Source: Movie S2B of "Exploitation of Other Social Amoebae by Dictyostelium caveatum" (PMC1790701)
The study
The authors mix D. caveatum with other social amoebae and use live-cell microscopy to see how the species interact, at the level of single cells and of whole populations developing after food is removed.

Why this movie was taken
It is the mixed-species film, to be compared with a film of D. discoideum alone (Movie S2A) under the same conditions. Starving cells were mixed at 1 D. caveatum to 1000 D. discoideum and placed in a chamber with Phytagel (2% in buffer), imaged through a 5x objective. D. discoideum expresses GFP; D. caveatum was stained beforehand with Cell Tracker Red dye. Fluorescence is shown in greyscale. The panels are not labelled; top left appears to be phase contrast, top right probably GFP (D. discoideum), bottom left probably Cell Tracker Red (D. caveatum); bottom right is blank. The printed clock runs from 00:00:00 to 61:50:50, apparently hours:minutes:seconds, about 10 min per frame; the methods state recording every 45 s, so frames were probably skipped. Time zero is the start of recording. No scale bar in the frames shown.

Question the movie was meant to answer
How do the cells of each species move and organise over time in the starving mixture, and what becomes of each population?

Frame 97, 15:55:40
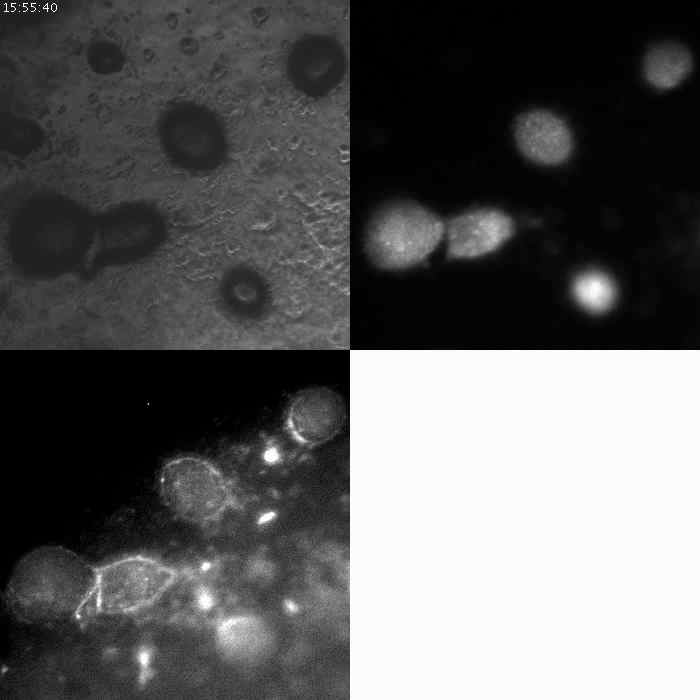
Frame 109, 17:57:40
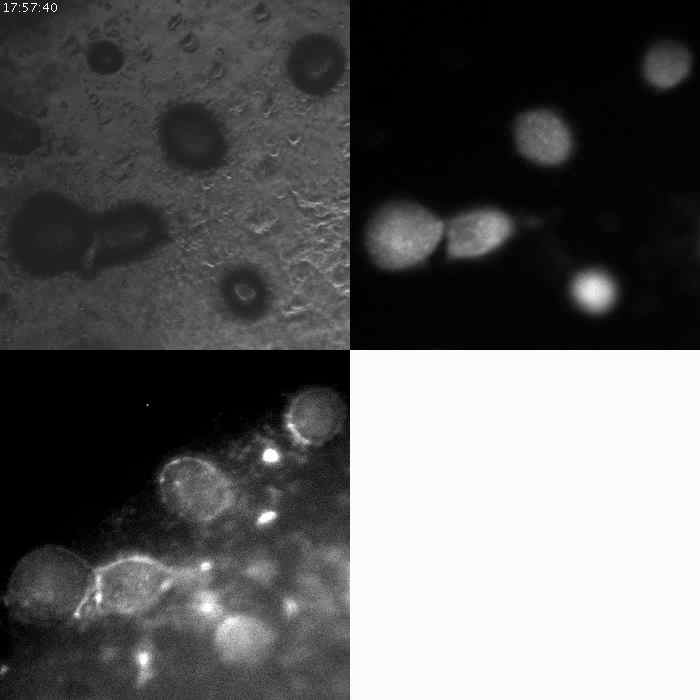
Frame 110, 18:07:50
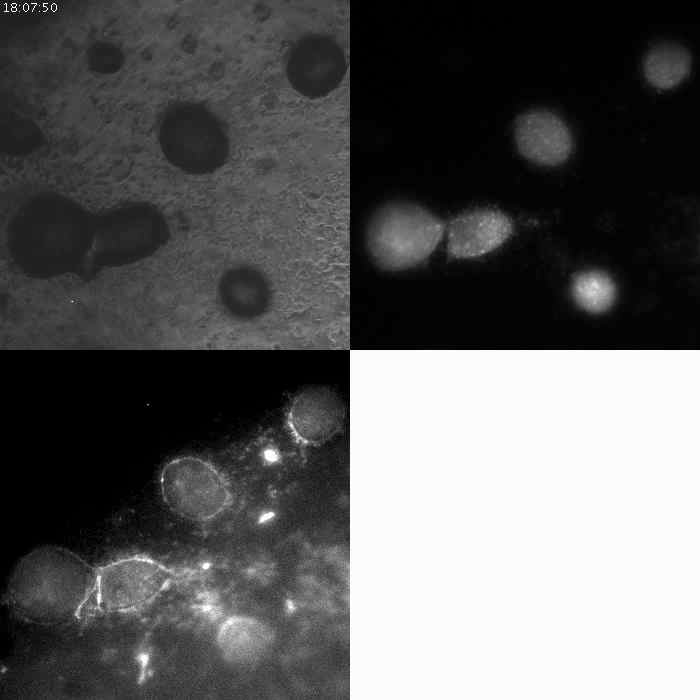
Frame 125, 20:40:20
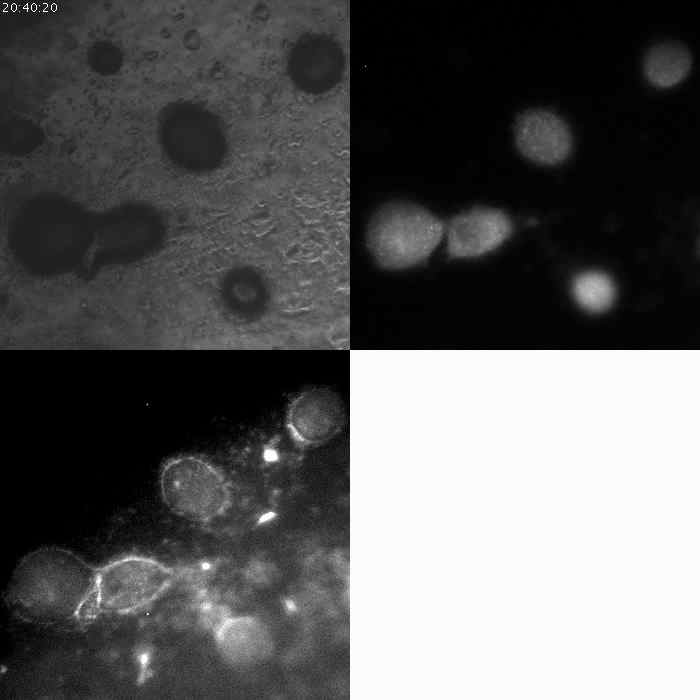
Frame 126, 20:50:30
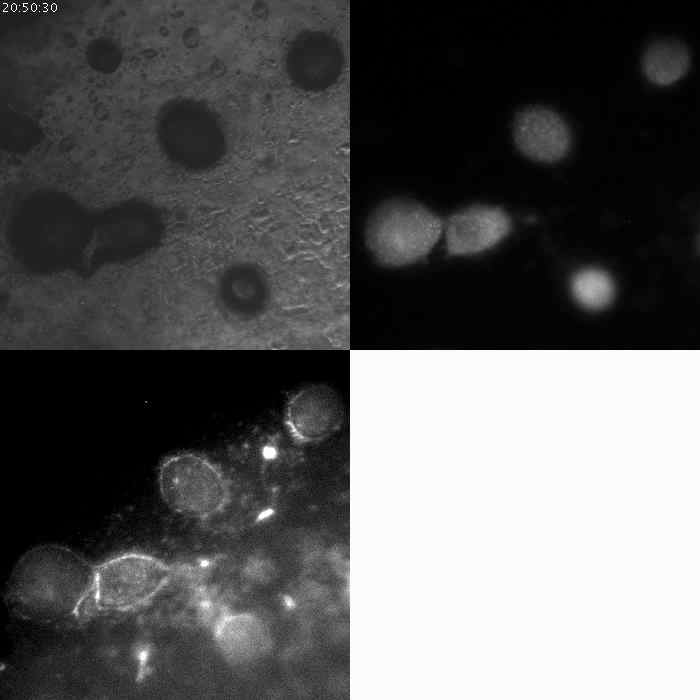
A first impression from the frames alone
Mounds miss tip formation many hours before most host signal is lost. Seen: the mounds round up by about 10 h and stay tipless to about 26 h, while GFP stays strong until about 24 h. Earlier notes record that D. discoideum alone tips by about 10 h. Inference: a small predator population may block morphogenesis before it has eaten most of the host. This could work through a diffusible factor, local disruption of tip organisers or altered adhesion. Simple prey shortage is a poor explanation for the early block. Arrest at the mound stage is known for this predator, so the new element is the long gap between block and host loss.

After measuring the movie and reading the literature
Predator freezes prey mounds long before eating them
In the two films of prey amoebae mixed with a few predators, prey mounds did not form the tip that organises further development, although most of their fluorescence was still present when tips were due; the source paper already reports this block and traces it to a small secreted molecule.

Live prey cannot be counted in these films and GFP is not corrected for bleaching or lamp changes, so 'host loss' below means loss of signal.

Starving Dictyostelium discoideum cells gather into mounds, and each mound raises a tip that organises the slug and fruiting body. The finding says that a trace of the predator D. caveatum prevents tips long before the prey is eaten. The pixels agree, with a correction to the timing.

In this mixture 0 of 5 GFP-measured mounds tip between 10 and 26 h; in the three measured for shape the aspect ratio never exceeds 1.24. In the predator-free control S2A, 7 of 7 pass 1.4 at 10.1-12.0 h. In the second mixture, S3B, 0 of 3 large mounds tip to about 33 h. Its control S3A is looser: 3 of 5 mounds elongate by 12.6 h, one by 15.7 h, and one is not seen to tip before a slug reaches it.

The host signal is not steady to 24 h. In all five mounds GFP falls to 90% at 13.4-14.2 h, and to half at 22.7-25.2 h. All cross 75% at one frame, 18.1 h, probably a lamp step. The gap from control tipping to half-loss is about 11-15 h, or at least 7 h against the latest seen control tip. GFP can outlive an eaten cell (Fig 1A), so S3B matters more: host prespore and prestalk reporters keep rising to about 17-21 h in blocked mounds, and the paper describes prey as the majority of cells in its 16 h section. Most prey being dead by 10 h is therefore unlikely.

The cause is not visible in the film. The paper supplies it: predators behind a membrane block mounds at pore sizes of 1 kDa and above, dialysate delays development by 4-6 h, and about 75% of blocked aggregates recover in buffer. Those tests used dense predators, so the step to 1:1000 mixtures is inference; contact may contribute.

The observation is also in the paper. It says aggregates form on time, make no tips and stay frozen until predators fruit after about 36 h; Fig 2B shows this film at 08:20, and Fig 3B shows reporters on without tips. Only the gap in hours is unplotted, a detail.

Rotation could not be retested, because sampling is too coarse. The nearest other paper opened links tipless mounds to adenosine deamination, but those mounds rotate and nothing here tests it. Conclusion: real, well explained and already reported.

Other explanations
1. Most prey already dead at about 10 h. Against: GFP near 90% at 13-14 h in 5 of 5 mounds; CFP and YFP rise in S3B; the 16 h section in Fig 1B is described as mostly prey cells. For: GFP remains visible in phagosomes (Fig 1A), so GFP overstates live prey; Fig 1B also shows many large predators by 16 h. About 4%.
2. Local damage, contact or altered adhesion as main cause, without a diffusible factor. For: predators are in the mounds and the film cannot exclude it. Against: block across membranes. About 9%.
3. Chance or plating: slow or dense mounds. For: 2 of 5 S3A control mounds stay round to at least 14.5 h. Against: neither mixture shows any tip by 26-33 h; S2A 7 of 7 tip. About 2%; light damage is unlikely as S2A tips under the stated same recording.
4. Bleaching or lamp change explains part of the GFP fall: likely in part (18.1 h step). It affects the size of the gap, not the absence of tips; bleaching would make true host loss later.

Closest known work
PMC1790701 (opened, source): same block, order of events and diffusible mechanism; only an hour-by-hour GFP measure is missing. Nearest other paper opened: PMC12711200 (relevant passages only): D. discoideum adgf mutants stay as tipless mounds to 30 h, mimicked by an adenosine deaminase inhibitor; mutant-conditioned medium arrests wild-type mounds. Same: long, diffusible mound arrest. Differs: no predator, and those mounds rotate, whereas the source paper reports no rotation in mixed mounds. Left as new: only the size of the gap in hours, a detail. PMC3783435, PMC2257935 and PMC3488011 were seen in search results only. Searches on D. caveatum returned no other paper on this block; Waddell's work is known only through the source paper.

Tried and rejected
Rotation by optical flow: S2A at its native 166 s gives 70-93% sign agreement in GFP, but only 57-78% at about 11 min steps; the mixture at about 10 min gives 51-68%. The ranges overlap, so absence of rotation is not independently established. Absolute GFP comparison of S2A and S2B: rejected, contrast is set per movie and the control saturates after about 9 h. S3B intensities after about frame 120: rejected, shared dip in all channels. Some S3B YFP pixels saturate (up to 507 per frame), so its later rise is if anything underestimated. Fused S2B mound as a slug: rejected. Spheres within mounds from about 26 h: read as the later predator aggregates the paper describes, not host tips; identity not tested.

